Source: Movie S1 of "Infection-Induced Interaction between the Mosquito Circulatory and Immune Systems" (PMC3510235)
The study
The authors use in vivo cell staining, microdissection and intravital imaging in adult female malaria mosquitoes, Anopheles gambiae, to study how hemocytes (immune cells), pathogens and the circulatory system relate around the heart, especially at the periostial regions, the areas surrounding the heart's ostia (valves).

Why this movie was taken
To follow hemocytes and bacteria near the heart of a living, restrained mosquito from the start of an infection. Hemocytes were labelled by injecting CM-DiI (red); live GFP-expressing E. coli (green) were then injected, and recording began within 10 s. Dorsal view of a periostial region, anterior toward the top. Time-lapse images were taken in both channels every 5 s; the card gives a playback rate of 1.5 min per second. The file opens with a title card and ends with a still card showing the 0 min and 15 min post-infection views side by side. Scale bar on that card 100 µm. The layout of the frames between is not known here.

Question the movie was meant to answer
Where are the bacteria relative to the labelled hemocytes over about the first 15 min after injection, and do the hemocytes themselves change position or number?

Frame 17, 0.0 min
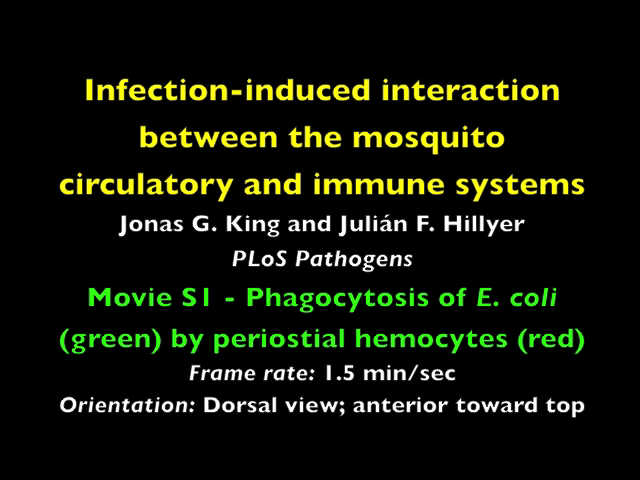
The mosquito's heart drives an open circulation: this muscular tube runs along the dorsal midline of the abdomen, and hemolymph from the body cavity enters it through paired valves, the ostia. Other work shows that the heart periodically reverses its direction of pumping and that the abdominal ostia admit hemolymph when flow runs toward the head. Anything suspended in the hemolymph, including bacteria, is therefore drawn repeatedly past these inlets. Some hemocytes circulate, while others sit attached to tissue; those fixed around the ostia, the periostial hemocytes, are well placed to capture what the flow delivers. Most phagocytic mosquito hemocytes are granulocytes.

The experiment tests this arrangement from the first seconds of infection. CM-DiI marks the hemocytes, and GFP marks the live E. coli. GFP gathering on stationary CM-DiI-labelled cells would indicate capture by resident hemocytes, whereas new labelled cells appearing would suggest recruitment. Overlap alone would not separate surface binding, engulfment, or bacteria lying above or below a cell.

No state of the animal can be read yet, because this frame is only the title card. It names phagocytosis by periostial hemocytes, which is the authors' interpretation; neither cells nor bacteria are visible, so the card's time is not an infection time point.

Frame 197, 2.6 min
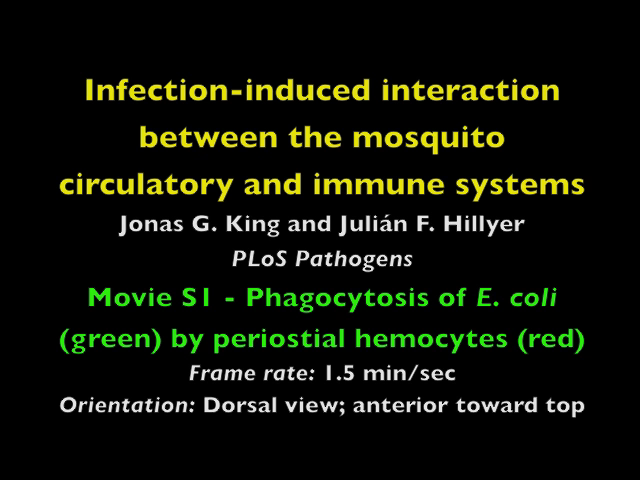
The mosquito's hemocytes and the injected bacteria are still out of view, so this interval says nothing about the immune response: the title card only begins to dim toward the recording. The 2.6 min label counts time spent on the card, so it should not be read as 2.6 min of infection, and a later label will not give infection time by itself; only a clock on the cards, or the count of live images, can do that.

That matters because capture could be quick. In other insects, phagocytes can bind bacteria within minutes of contact, and flow through the heart can spread injected cells through the hemolymph on a similar scale. The first live view, taken within about 10 s of injection, is therefore the baseline to look for: which CM-DiI-labelled hemocytes already sit beside the heart, and how much GFP is already with them. Hemocytes present there at the start would be residents rather than recruits to this infection.

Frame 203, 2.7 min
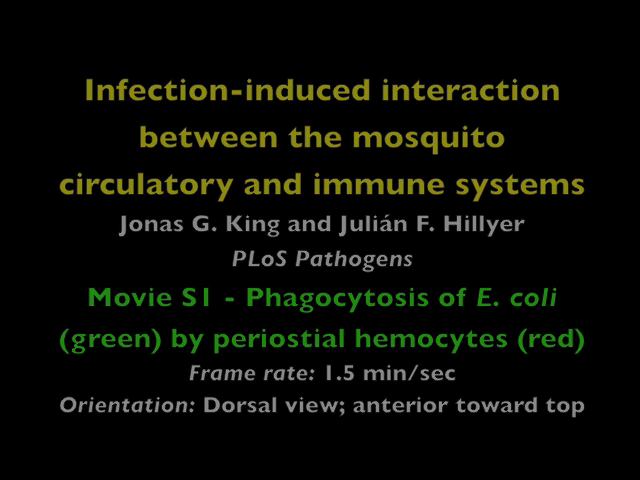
The mosquito's hemocytes and the GFP-expressing *E. coli* are still out of view, so nothing can yet be said about capture or recruitment. Only the title card changes, continuing to fade, and the fading is not a loss of either fluorescent signal.

One point will matter once the animal appears. In other work, the *Anopheles gambiae* heart beats at roughly one to two contractions per second, so several beats pass between images taken 5 s apart. Bacteria or hemocytes carried freely in the hemolymph should therefore appear in one image and be gone in the next, while those attached beside the ostia should hold the same place from image to image. Persistence at one spot will be the first sign that bacteria have been captured, although it cannot by itself show that they have been engulfed.

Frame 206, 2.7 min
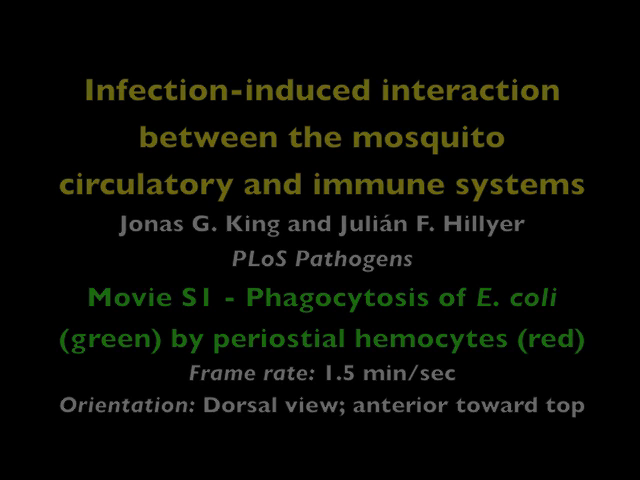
The mosquito's heart, hemocytes and injected *E. coli* are still not in view. Only the title card has dimmed further, so this interval gives no evidence of capture, recruitment or the state of the infection.

One more point will help in reading the live images. The GFP signal reports where the bacteria are, but not faithfully what becomes of them. In other phagocytes, a bacterium that has been engulfed sits in a compartment that acidifies and fills with digestive enzymes, and many GFP variants dim in acid before the protein is broken down. Growing GFP signal on a CM-DiI-labelled hemocyte would therefore mean that bacteria are accumulating there faster than their signal is being lost, while later dimming could reflect acidification, digestion, detachment or bleaching.

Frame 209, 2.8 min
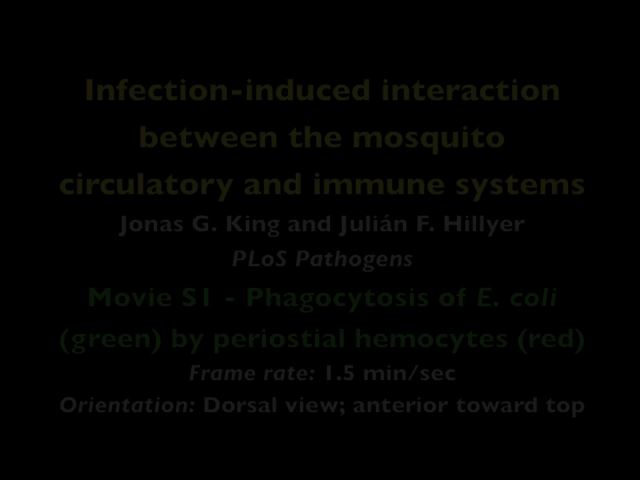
The mosquito's heart, hemocytes and injected *E. coli* remain out of view. The title card has faded almost to black, so there is still no evidence of bacterial capture or hemocyte recruitment, and the live baseline has yet to appear.

The hemocyte label also limits what can be counted later. CM-DiI inserts into cell membranes and is retained. Because it was injected before the bacteria, a labelled cell arriving beside an ostium would probably be an existing hemocyte that had moved there from elsewhere in the body. Any hemocyte that escaped labelling could arrive unseen, and bacteria it captured would appear as stationary GFP without CM-DiI. GFP away from labelled cells therefore need not mean that the bacteria are free.

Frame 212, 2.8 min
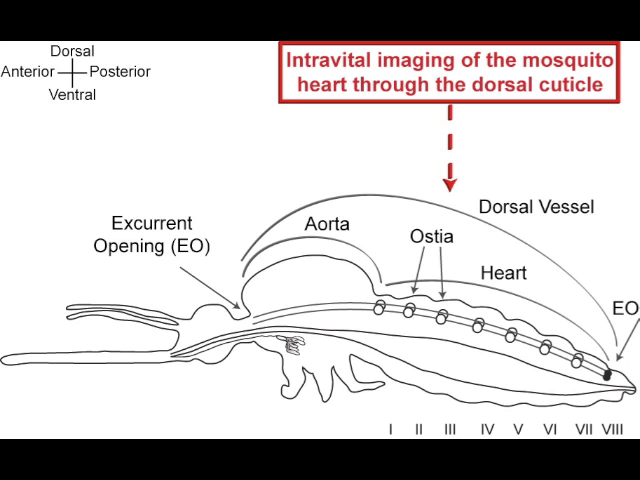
The mosquito's hemocytes and the injected *E. coli* are still out of view, but a side-view drawing now lays out the pump that circulates them. The dorsal vessel runs as an aorta through the thorax and a heart through the abdomen, with paired ostia spaced along the heart and an excurrent opening at each end. Two exits fit a heart that reverses: in other work, forward flow leaves near the head and backward flow leaves at the tail, with the pair of ostia at the thorax-abdomen junction feeding backward flow.

Repeating inlets give the animal several places where hemolymph converges, so capture could happen along the whole abdomen; a movie of one periostial region samples only one of them. Viewed through the dorsal cuticle, each pair should lie on either side of the heart, so hemocytes held there should form clusters flanking the midline. Infection timing has not yet begun.

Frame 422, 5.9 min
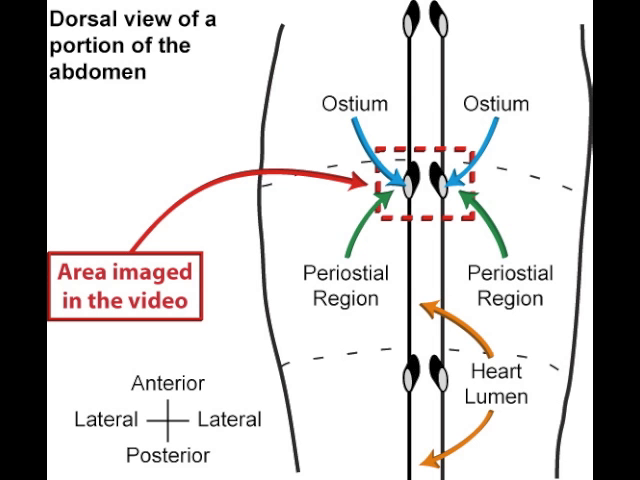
The mosquito's heart draws hemolymph inward from both sides through each pair of ostia. The drawing now puts the periostial regions just outside the heart wall, beside these inlets, so hemocytes attached there would meet bacteria before the flow carries them into the lumen. Each ostium is drawn with a flap slanting inward and toward the head, a shape that probably lets forward flow in and is pressed shut when the heart pumps backward. Delivery of bacteria to this site should then come in bouts, as heartbeat direction alternates.

The outlined area spans both sides of one pair near a segment boundary, so my earlier "one periostial region" should be one pair of them. The two sides can serve as a check on each other: similar GFP gain on both would fit capture from shared flow, while signal along the midline would more likely lie in, above or below the heart. No living cells or bacteria are visible yet.

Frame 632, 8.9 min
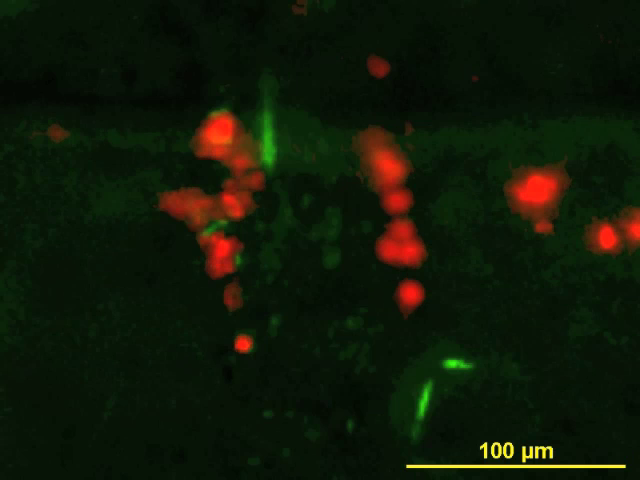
The mosquito already has hemocytes on both sides of its heart very early in infection, while most bacteria are still off these cells. CM-DiI-labelled cells form two clustered rows about 75-80 µm apart, flanking the midline as expected of periostial hemocytes. They were probably resident before this infection, though staying in place has yet to be shown. Other labelled cells lie farther lateral, one with fine projections that suggest spreading on tissue, and a single small cell sits ahead of the second row.

The first live view shows many small GFP points in the space between the rows and little GFP on the rows themselves. Longer GFP streaks, roughly 15-40 µm, far exceed a normal *E. coli* of about 2 µm, so they are probably bacteria moving during the exposure, or clumps and chains. In the next image one runs parallel to the heart just medial to the first row, fitting flow in or alongside the vessel; two posterior streaks run at different angles, probably in the surrounding body cavity. Small GFP patches touch the first row, but the opposite row has no clear signal. These could be first captures or bacteria passing by; one image cannot distinguish them.

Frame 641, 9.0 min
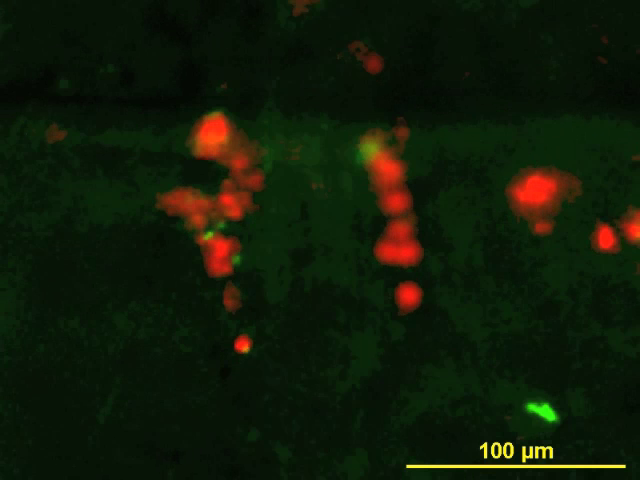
The periostial hemocytes are starting to hold bacteria within seconds, while other bacteria are still being carried past. The small GFP patches between and beside cells of the first row keep their places through successive images, which favours attachment over passing flow and helps settle the earlier ambiguity. The opposite row now has GFP too: a soft patch appears at its anterior end and is still there an image later. Its blur suggests it lies at another depth, and so brief a stay makes capture only provisional.

The CM-DiI-labelled cells keep their arrangement, with no clear arrivals, so resident cells can account for this early binding. In contrast, the axial GFP streak disappears and other midline signals come and go, as expected of bacteria carried in or alongside the heart.

The posterior streaks also vanish, but a bright V-shaped signal farther lateral stays nearby while changing shape. It is probably a bacterial clump jostled by pulsing hemolymph, either loosely tethered or drifting slowly.

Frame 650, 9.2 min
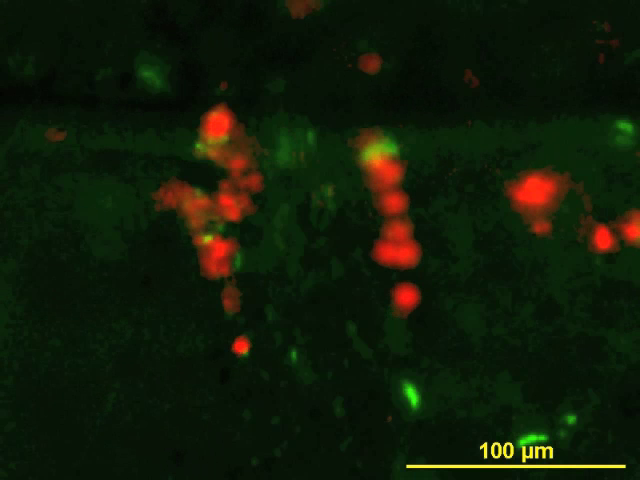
The periostial hemocytes on the second side now look like genuine captors: GFP at the anterior end of that row persists in every image, then brightens and spreads across the anterior cell. Bacteria are probably accumulating there faster than they detach, which strengthens the provisional call of capture, although a focus shift could add some brightness. On the first side, the GFP between cells also stays put. The anterior cell there shifts back and forth, probably pulled by the beating heart. GFP shows at its posterior edge when the cell is displaced, and the cell looks mixed in signal otherwise, as if bacteria lie on or beneath it.

Contact does not always lead to retention: GFP appears on a small posterior cell in one image and is gone in the next. The labelled cells otherwise keep their number and arrangement, so binding still needs no recruitment. The lateral V-shaped clump separates and shifts posteriorly, making slow drift likelier than the tethering I suggested.

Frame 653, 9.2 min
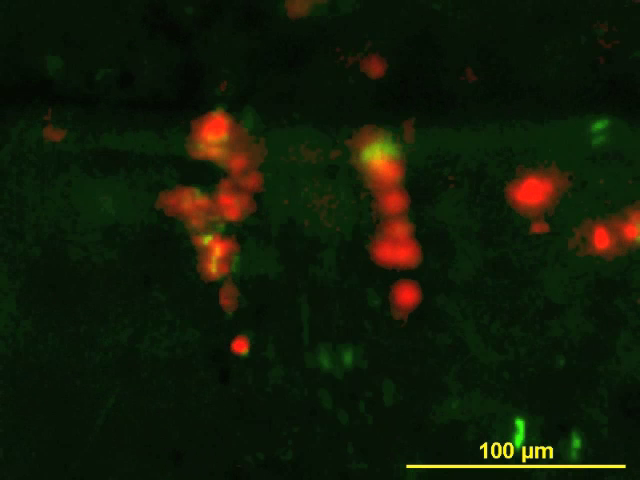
The resident hemocytes are keeping what they have caught while the heart continues to carry other bacteria past them. GFP stays on the anterior cell of the second row and between cells of the first, with little clear net gain. Near the posterior end of the first row, a new GFP line appears over a labelled cell. It could be a fresh capture, but one image cannot exclude bacteria passing above or below it.

Between the rows, a diffuse GFP patch more than 20 µm long lies on the heart-facing side of the first row in one image and is gone in the next, as expected of bacteria blurred by flow in or near the heart. A faint CM-DiI signal beside the anterior end of the second row strengthens and then weakens; it has come and go from image to image since live imaging began, so it is more likely a cell shifting in depth than a new arrival.

One posterior GFP rod, about 13 µm long, holds place and shape for an image before turning, so not every long signal is a motion streak; some may be clumps or chains.

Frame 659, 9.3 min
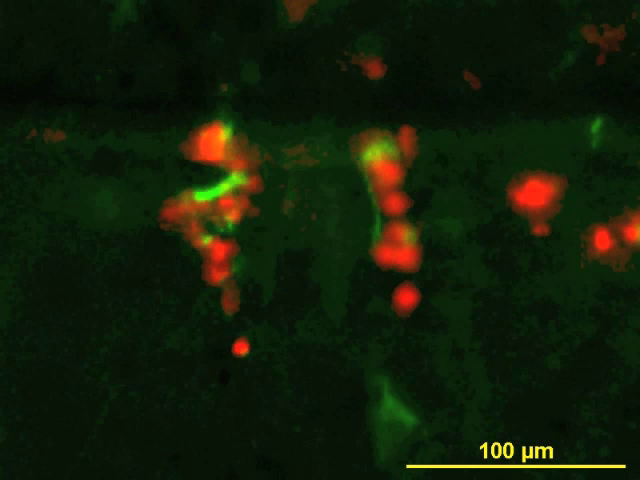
The resident hemocytes are collecting more bacteria while flow keeps delivering them to the inlets. A posterior cell in the second row gains GFP along its lateral side and keeps it for three images, so capture on that side now extends beyond the anterior cell. In the first row, the GFP held between the middle cells since the start brightens for two images, and a patch sits at the anterior cell's front and then medial edge. These are probably attached bacteria, but engulfment cannot be judged.

In the last image, a bright GFP streak about 25 µm long angles toward the heart through the gap in the first row, and a thinner one follows the heart-facing edge of the second. Both fit bacteria moving toward or along the ostia, though clumps are possible. The line over the first row's posterior cell vanished, so it was not a lasting capture. The faint CM-DiI signal beside the second row has returned more strongly, again fitting a cell shifting in depth; recruitment remains unproven.

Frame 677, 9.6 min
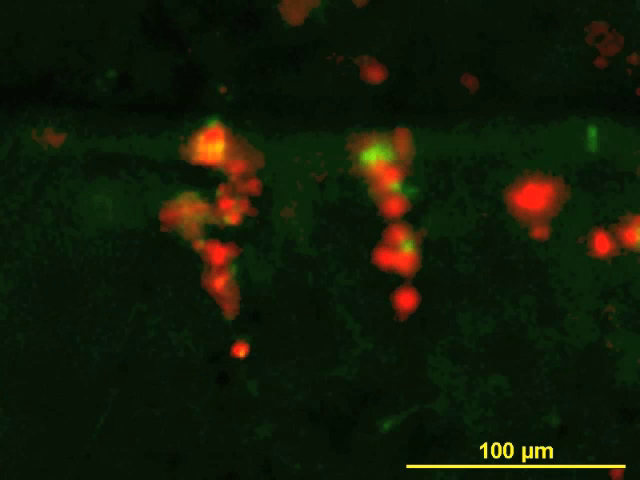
The resident hemocytes hold their catch on both sides of the heart, although much of what reaches them escapes. In the second row, GFP stays on the anterior cell and on the lateral side of the posterior cell. In the first row, the anterior cell and a lateral cell end with GFP mixed through their CM-DiI signal, probably from bacteria clinging to or inside them, though a focus shift may contribute.

The bright streak in the first row's gap is gone by the next image. The GFP between that row's middle cells, held since the first live images, also largely disappears, so bacteria can stay attached for more than a minute and still be lost. Farther back, a GFP rod pauses between the last two cells of this row for two images and then leaves. A short, bright streak reaches the second row's lateral edge, and afterward a dim patch remains nearby: possibly a fresh capture.

An axial GFP streak about 90 µm long fits fast flow in the heart; other work puts that flow above 8 mm/s (PMC2944847). Far lateral, a changing GFP signal stays put without a labelled cell, suggesting loose tethering. No recruits settle; the faint cell beside the second row again weakens and returns.

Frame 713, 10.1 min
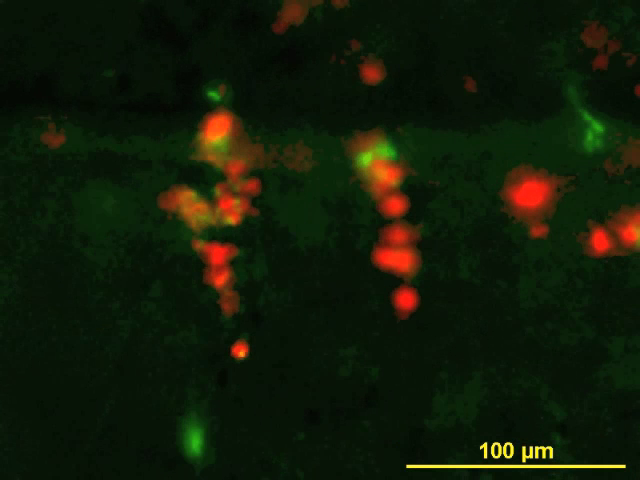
The resident hemocytes keep only some of what they touch. In the second row, the posterior cell loses its lateral GFP after the first image and does not regain it, so about a minute of contact was not lasting capture; the dim patch at this row's lateral edge also goes. Weak adhesion or a pull from flow could explain both losses. The anterior cell of that row retains its GFP, which resolves into two patches at the end.

A new GFP patch just anterior to the first row holds its place for more than a minute, beside a faint CM-DiI spot, so it is probably tethered there. A line in the first row's gap lasts one image and a dot lasts two, as expected of passing or barely held bacteria.

The faint cell beside the second row dims when the first row's anterior cell shifts forward, suggesting that shared heart or body movement carries it out of focus. No recruits settle. The far lateral GFP signal more than doubles in area between two images and ends branched, about 30 µm long, perhaps joined by a passing clump.

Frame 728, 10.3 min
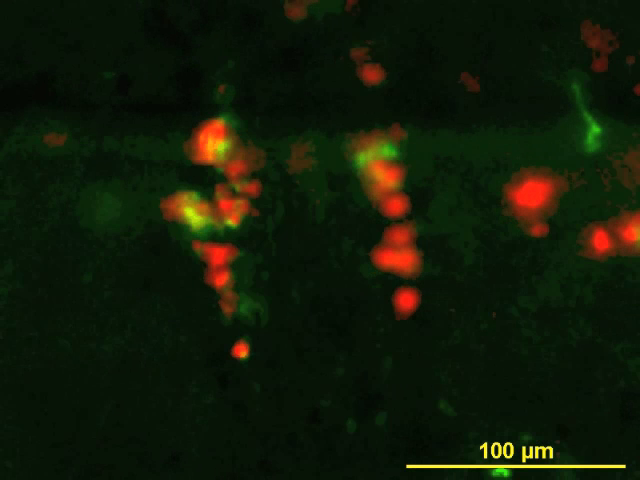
The resident hemocytes are adding to their catch unevenly. The lateral cell of the first row, previously mixed with dim GFP, brightens abruptly partway through the interval and keeps a strong patch along its posterior side to the end, so it has probably taken on another bacterium or clump. A focus change could contribute, but its CM-DiI-labelled neighbours do not brighten with it. The second row's anterior cell keeps both GFP patches.

The patch just anterior to the first row fades after the next image, having stayed about a minute and a half; dim GFP remains around the labelled spot there, so the bright part left or dimmed while some signal stayed. A GFP dot touches the anterior cell's front edge just before this loss, but hand-over to that cell cannot be shown. GFP on this cell shifts from its posterior to its medial side as the cell moves, so these changes are not clear gains.

A brief GFP streak near the midline and a drifting posterior clump show that delivery continues. The labelled cells otherwise hold their arrangement, without evident recruitment.

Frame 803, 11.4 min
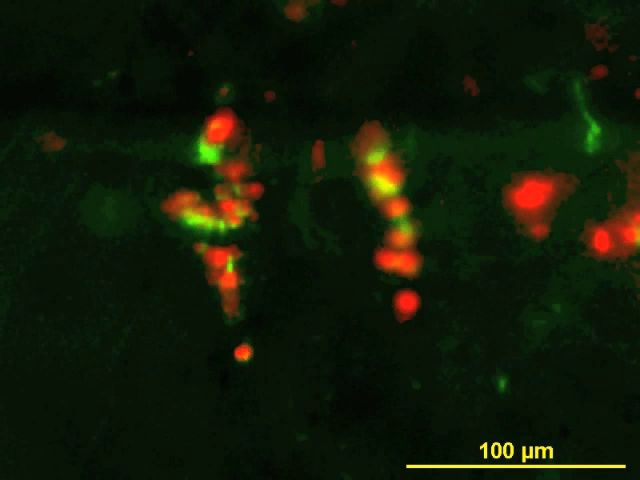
The resident hemocytes are now capturing bacteria farther back along both rows, and these catches last. In the second row, a strong GFP patch settles on the posterior side of the anterior cell group, and soon afterward another GFP signal appears between the next cells back. Both stay to the end, so this side again holds bacteria beyond its anterior cell. In the first row, a GFP rod about 7 µm long lodges between the posterior cells and remains for more than three minutes, while GFP along the lateral cell's posterior edge extends toward the middle cells. The anterior cell exposes bright GFP when it shifts forward, probably bacteria on its surface or just beneath it rather than a new catch.

The second row also appears to gain a hemocyte. The small CM-DiI-labelled cell, about 10 µm across, that had stayed some 20 µm ahead of this row since the first live image leaves its place between two successive images. In the same step the row's front gains a labelled body, which remains. It has probably been carried or pulled back onto the row; a change of depth cannot explain a loss in one place and a gain in another as simply.

A brief elongated CM-DiI signal at the midline may be a circulating hemocyte. A second small labelled cell appears partway through, heart-side and ahead of the first row, and stays there.

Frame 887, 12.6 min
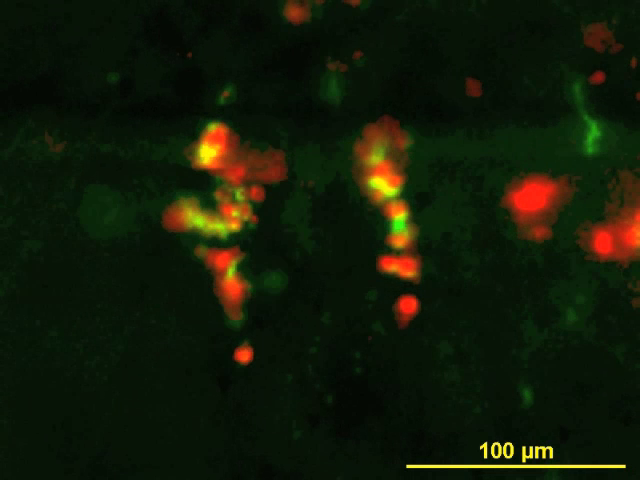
The resident hemocytes are now mostly consolidating their catch, with one clear gain. In the second row, GFP between the cells behind the anterior group brightens midway through the interval and stays compact and strong, so more bacteria have probably stuck there, although a change in focus could contribute. The GFP rod between the first row's posterior cells also stays, which supports firm attachment.

The first row's anterior cell shifts back over the GFP exposed behind it, and the two signals then move together, mixed. This fits bacteria bound to the cell or already inside it; the overlap alone does not show engulfment. The lateral cell's GFP also overlaps its CM-DiI more broadly, with the same uncertainty.

Apart from one compact GFP body, only faint, brief GFP signals cross the midline, so fewer bacteria may be passing. The small labelled cell ahead of the first row does not simply vanish. It shifts toward the tail, by roughly 20 µm over about four minutes, rocking with the heart, grows brighter, and touches the labelled material beside the anterior cell. By the end it forms a broad body there. This looks like a hemocyte joining the row, probably by crawling or being drawn back with the flow around the ostium; keeping that place would confirm that it has settled.

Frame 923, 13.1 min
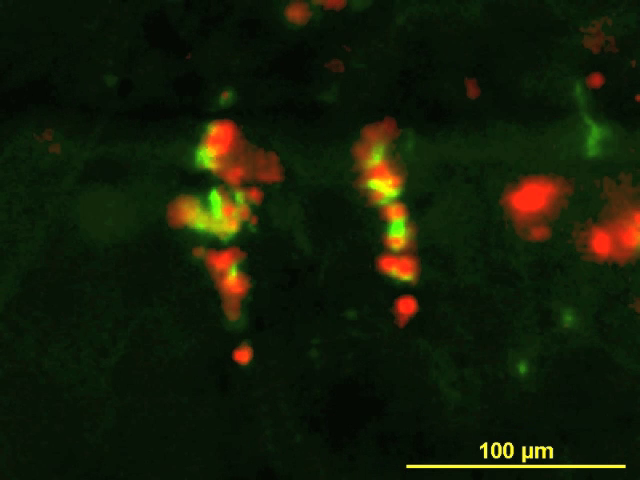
The resident hemocytes have made another firm-looking catch, this time in the middle of the first row. A GFP rod, aligned with the heart and about 14 µm long, appears abruptly between the lateral and middle cells and holds its place for almost a minute and a half. It is too long for one ordinary *E. coli*, so it is probably a chain or clump that flow delivered and the cells then gripped. It stays distinct from the CM-DiI signal, which favours surface attachment over engulfment so far.

The labelled cell that moved back to the first row's anterior cells stays there in every image, rocking with the row. Because its approach could be followed from a separate position, it is probably a hemocyte newly attached to the row rather than a resident shifting into focus. It carries little GFP, so it has yet to show any capture of its own.

The anterior cell again moves off its GFP at the end, so its earlier joint movement with that GFP was weak evidence for uptake; motion between the two channel exposures could also separate them. The second row keeps its catch without clear gain. One long axial GFP streak crosses the midline in a single image, but few other bacteria do.

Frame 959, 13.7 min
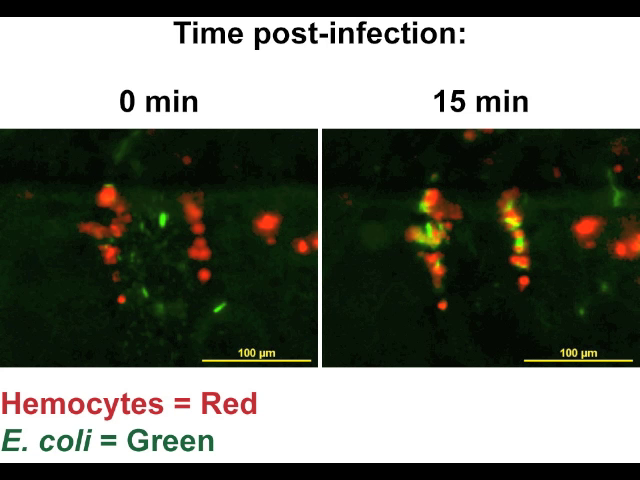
The resident hemocytes have, over about 15 min, turned a mostly free bacterial population near the heart into clusters held on both periostial rows. The comparison card shows many small GFP points between the rows at 0 min and little GFP on the cells; by 15 min the middle is nearly clear, while GFP sits on or between cells along both rows. Capture probably contributes to this clearing, but dispersal and quenching could too.

Capture is strongly local. The large lateral hemocyte stays almost GFP-free, as do the rearmost cells, so convergence of flow near the ostia probably matters as much as phagocyte competence.

The main clusters keep nearly the same arrangement, with small additions. At 15 min, labelled bodies lie at the front of the second row and on the heart-facing side of the first row's anterior cell that are not there at 0 min, and the single cell ahead of the second row is missing from its starting place. These match the two cells that moved in during the live images, so a little local recruitment is likely. Neither addition is where most of the GFP sits. Engulfment remains unproven here.

The card dates the first and last live views to 0 and 15 min, so the labels cannot be used as infection times.

